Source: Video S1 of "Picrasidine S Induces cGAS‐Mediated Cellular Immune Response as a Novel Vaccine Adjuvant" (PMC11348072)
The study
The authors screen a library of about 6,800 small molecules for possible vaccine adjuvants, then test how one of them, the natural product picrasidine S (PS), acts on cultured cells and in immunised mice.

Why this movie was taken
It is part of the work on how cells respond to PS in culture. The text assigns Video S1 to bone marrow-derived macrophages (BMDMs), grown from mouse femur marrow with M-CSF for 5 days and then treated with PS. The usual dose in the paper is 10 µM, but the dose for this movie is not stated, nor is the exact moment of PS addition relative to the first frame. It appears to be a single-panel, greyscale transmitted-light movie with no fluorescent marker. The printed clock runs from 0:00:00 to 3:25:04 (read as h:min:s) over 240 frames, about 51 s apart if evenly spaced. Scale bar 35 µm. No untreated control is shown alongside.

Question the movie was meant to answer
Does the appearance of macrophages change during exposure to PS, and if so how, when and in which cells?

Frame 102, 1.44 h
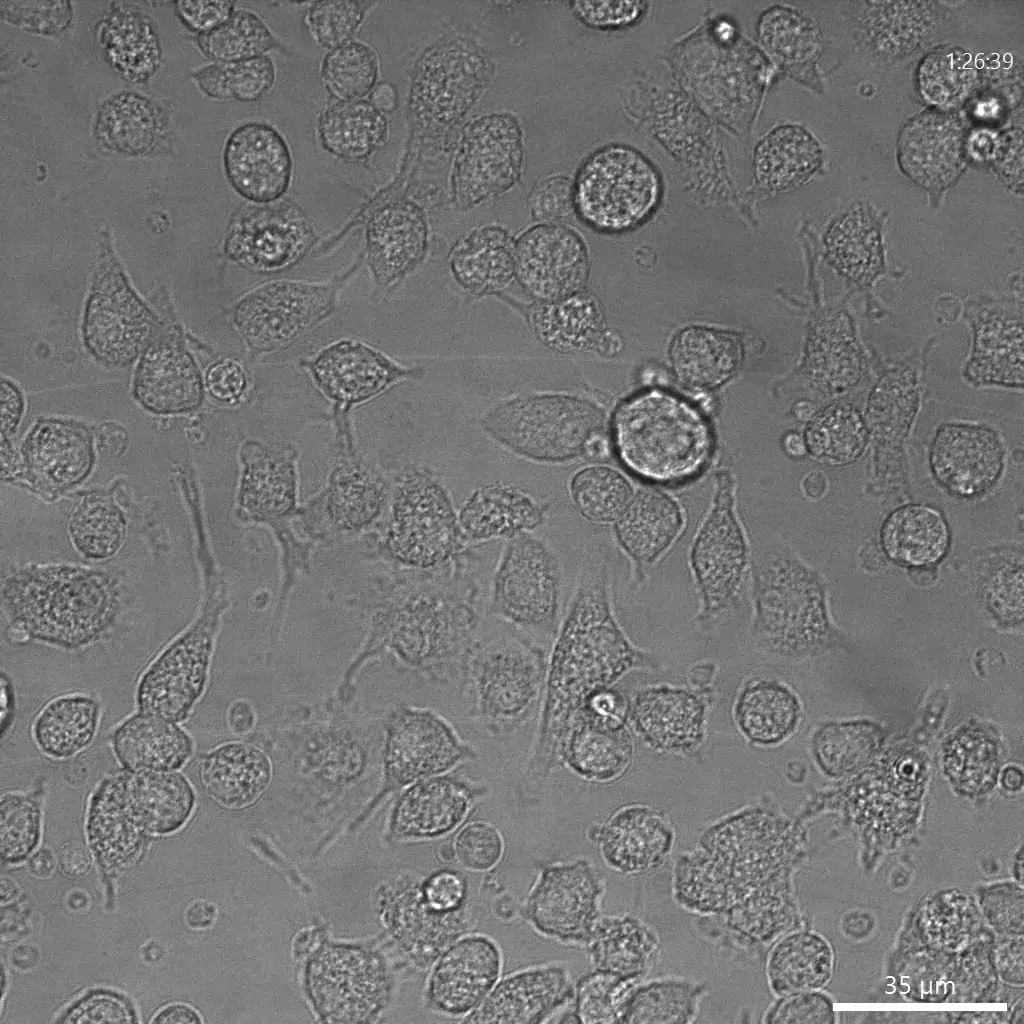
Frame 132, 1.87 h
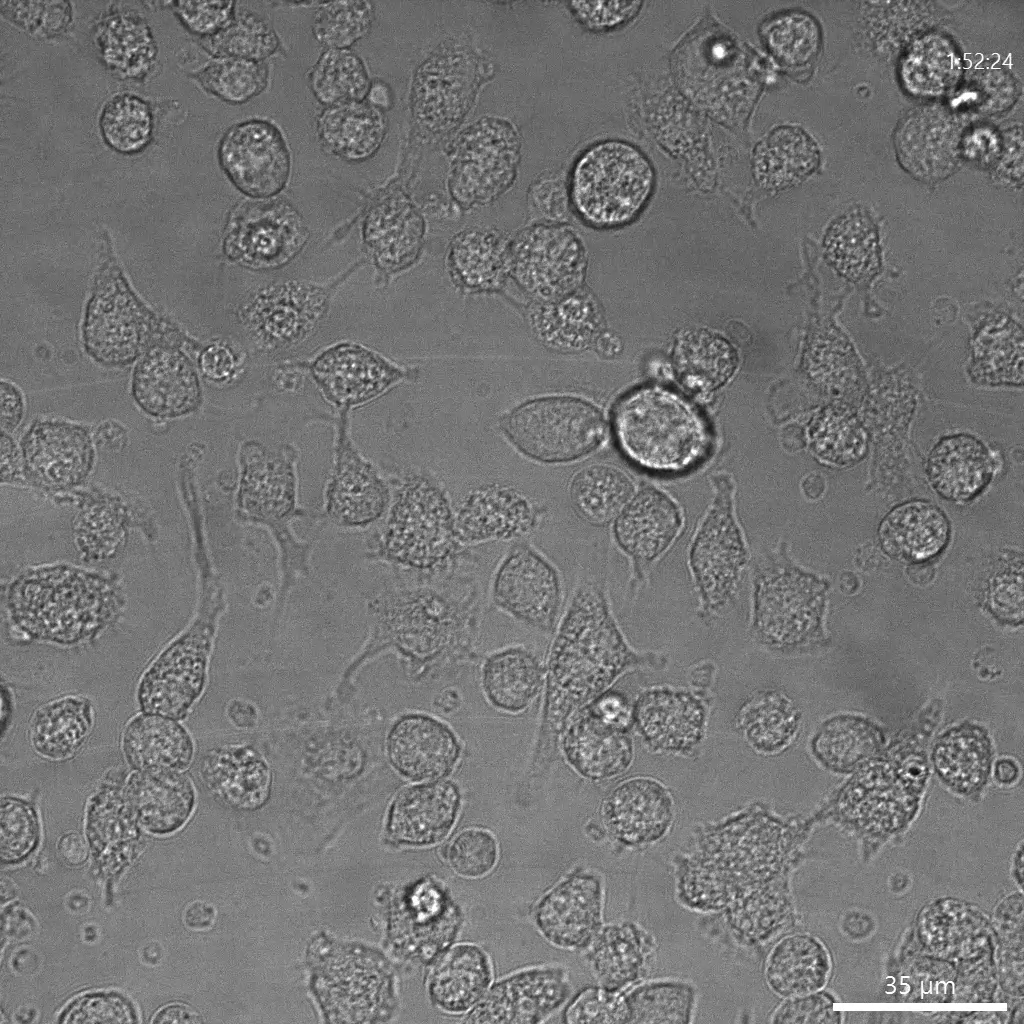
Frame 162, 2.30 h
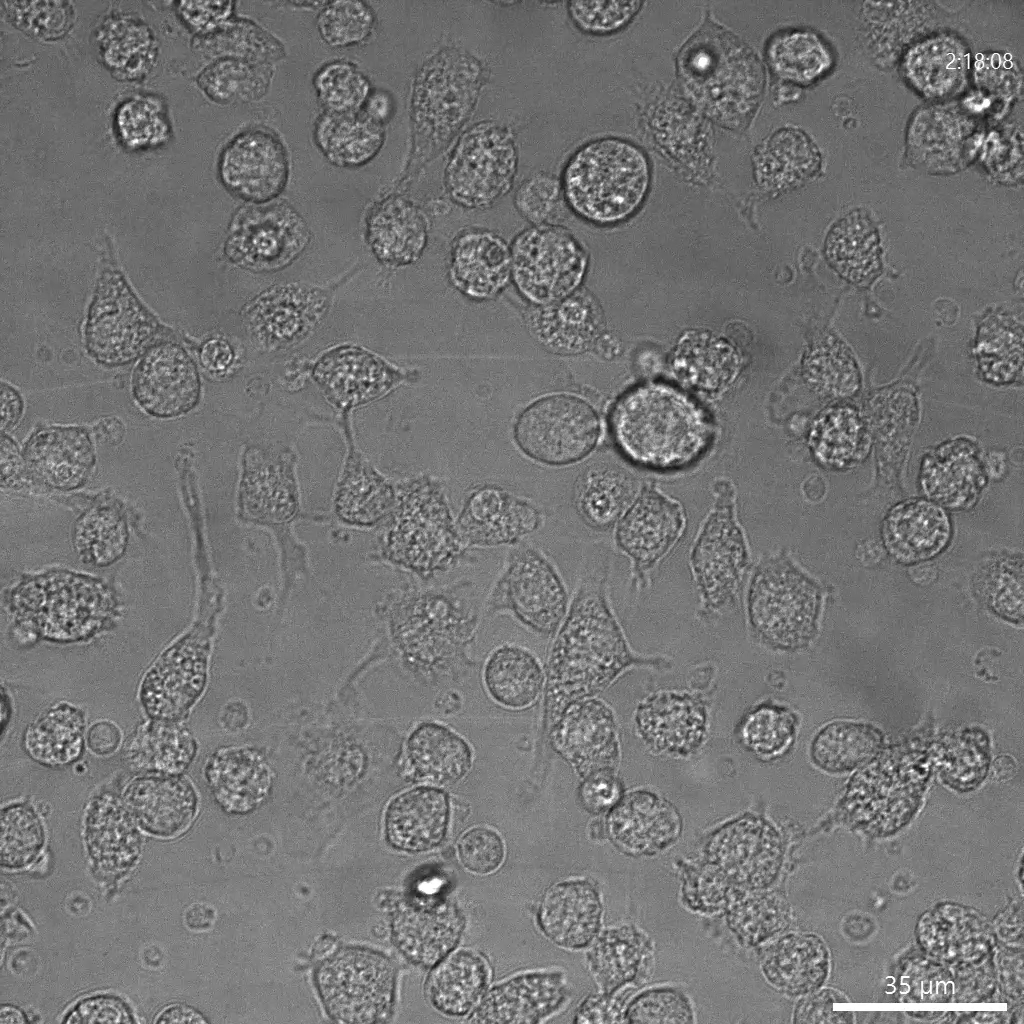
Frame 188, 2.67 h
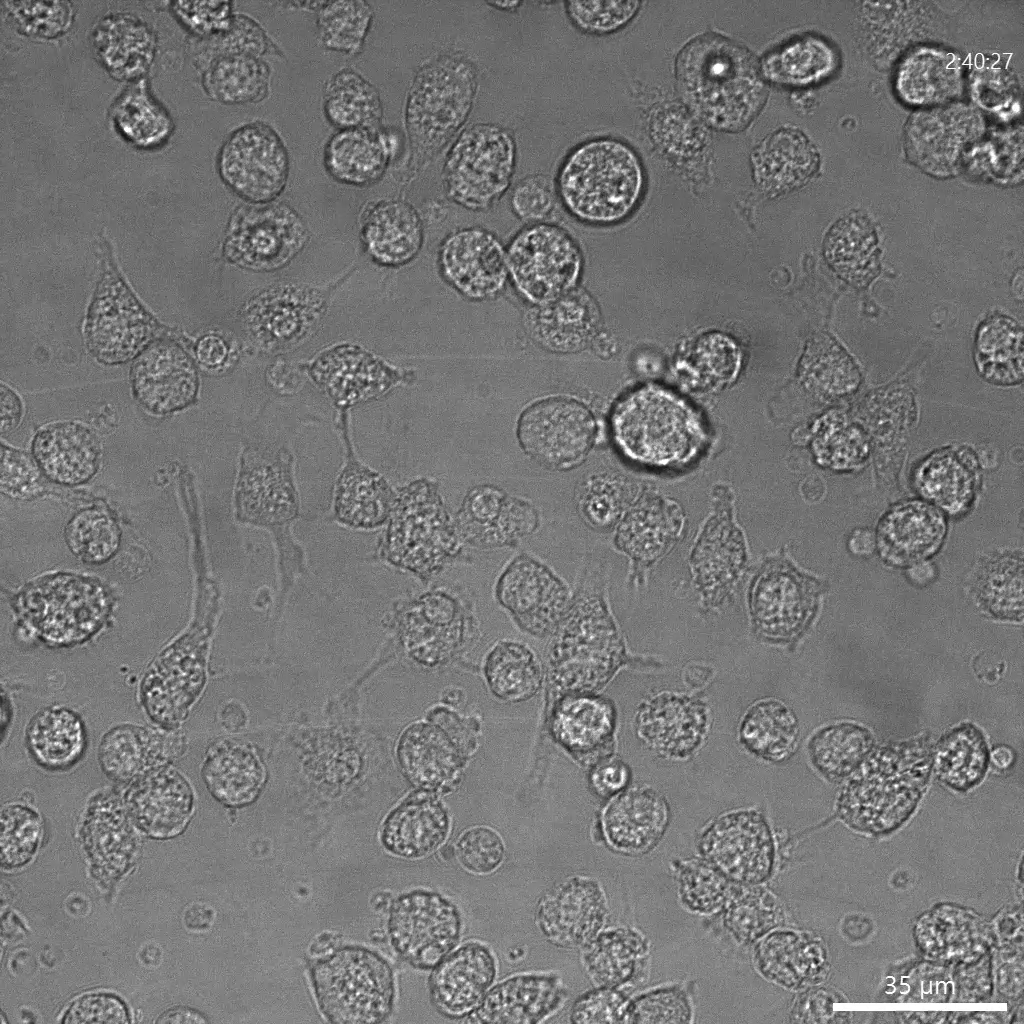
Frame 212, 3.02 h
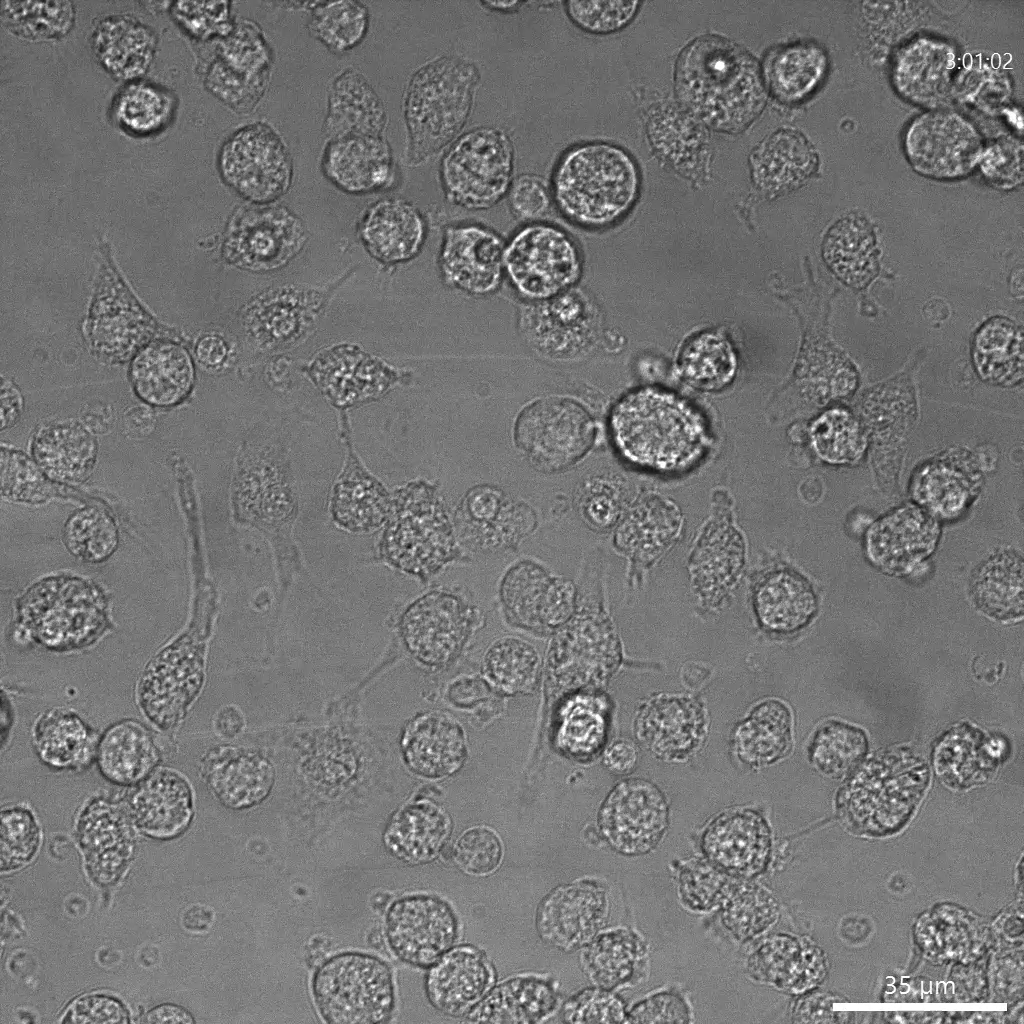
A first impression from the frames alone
A cell becomes a pale disc with one central refractile spot and never recovers: a candidate individual death in a field otherwise read as free of lysis. Seen: at about 1.36 h it has an outline like its neighbour's; by about 1.66-1.87 h it is a low-contrast disc roughly 11 µm wide, then it keeps a single bright central spot and an irregular faint margin to the end while the adjacent cell remains granular. Established: a thin, low-contrast body with a condensed centre is one look of dead macrophages, but unlabelled optics cannot show permeability. Inference: unlike the pale patches that later gathered, this one goes from outlined to pale and stays so. It would qualify the notes' statement that there is little sign of lysis.

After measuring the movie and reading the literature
One macrophage pales, then appears to burst
One drug-treated macrophage lost its sharp outline, rounded up for about eight minutes and then changed abruptly within a single 51-second interval, probably because its outer membrane gave way, which is the kind of death the authors already say this video shows.

What cannot be tested comes first. The movie has no membrane or DNA dye and no untreated control, so neither rupture nor the compound's role can be proved from it. One cell was followed.

That macrophage, next to the giant cell, very probably dies. At 1.3 h it is a small cell with a crisp outline. Over half an hour the outline fades (edge contrast about 30 down to 15), as the first reader saw. The bright spot comes later, at 1.9-2.0 h, and off-centre. The still frames skipped the decisive part: at frames 146-155 the cell becomes round, smooth and dark-rimmed, and within one 51-second interval at about 2.2 h the rim collapses and the interior changes. The change is sevenfold above the cell's own baseline and absent from its neighbour and the field. It is the strongest isolated, lasting step in the movie, and the only one of its kind among about 75 marked cells. A ragged granular patch holding a round body remains to the end. Membrane rupture with the nucleus left visible is the simplest reading, but it is inferred.

In Video S2, HeLa cells given the same compound show one-cell steps in 5 of 5 inspected events, four of them clear by eye. These were picked examples, and that file has near-repeated frames, so they give no rate and looser timing.

Some results went against a stronger story. The target's granules fell nearly still some 35-45 minutes before the step, which suggested arrest first and rupture later. The HeLa cells do not follow that order: they move before the step and settle after it. In the macrophage field, 17 of 75 cells become as still (0.90 or more), the target alone with a step, and a few flat cells were still from early on. The target's rising texture contrast also favours a high score. Stillness therefore does not mark death here.

Rivals fare worse. A particle would not break up and become a ring-like body; a focus or compression jump would not spare the touching neighbour. Sudden flattening or release without rupture is not excluded, but the rim never returns.

This is not a discovery. The source paper cites this very video for dying cells with membrane rupture and prints what appear to be its first and last views in Fig. 7E, beside ATP and LDH assays in related cells. Brief swelling before sudden rupture is documented with dyes in pyroptotic macrophages (PMC6294780). What is left is the timing in one cell. Propidium iodide imaging with an untreated control would settle it.

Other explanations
1. Particle resting on a flat living cell (about 0.03). Against: the spot grows within the texture, breaks up during the swelling and becomes a ring-like body.
2. Focus, stage or codec jump (about 0.03). Against: neighbour and field do not step; empty windows are not artificially static.
3. Rounding or release from the dish, with the step a sudden height change and no rupture (about 0.07). Against: the rim does not return in the last 84 frames. Not excluded without dye.
4. Apoptosis with secondary necrosis (about 0.04). Against: no blebbing or fragmentation seen in this cell; the paper finds few annexin-only cells, in BMDCs.
Cause, judged separately: phototoxicity or handling instead of the compound cannot be excluded without a control. Pathway: cannot be told from the movie; the paper reports no p-MLKL and no GSDMD cleavage change.

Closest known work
Nearest: PMC11348072 (source, opened): same movie, says membrane rupture. Left as new: only the step order and timing of one cell.
PMC6294780 (opened, passages): single BMDMs in pyroptosis swell from about 13 min before sudden rupture; nucleus rounds and condenses around rupture. Same: short rounding or swelling, then an abrupt end with a round body. Differs: gasdermin-dependent, dye-verified, other trigger.
PMC6994697 (opened, passages): label-free phase imaging of lytic death in epithelial lines; swelling, rupture, steep mass loss, no significant dynamic-score change once dead. Differs: cells and drugs.
PMC10611922 (opened, passages): organelles stay inside pyroptotic corpses. Resembles the granular remnant; other trigger.
PMC10987646 and PMC12238333: search results only, not opened.

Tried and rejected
Arrest-before-rupture as a general order: tested in 5 HeLa cells and not supported. Stillness as a marker of death: 17 of 75 BMDMs reach 0.90 without a step apart from the target. In the same count 43 of 75 are below 0.7, but fixed hand-marked positions and moving cells lower that figure, so it is not a count of living cells.
Outline radius as a swelling test: the boundary finder jumped (28-40 px), so no volume claim; the neighbour's edge contrast failed as a control because its search hit the window limit. One earlier "background" window was not clean.
Other detections in the main movie, where inspected (5 of 15), were moving bright cells or debris, the clock, or a weak texture change at 120-121; the rest are lower-scoring and were not inspected.
Two cells with a round body in a pale remnant (x 485, y 505 and x 262, y 500) resemble the end state but show no step; not counted as ruptures. No death rate was attempted.

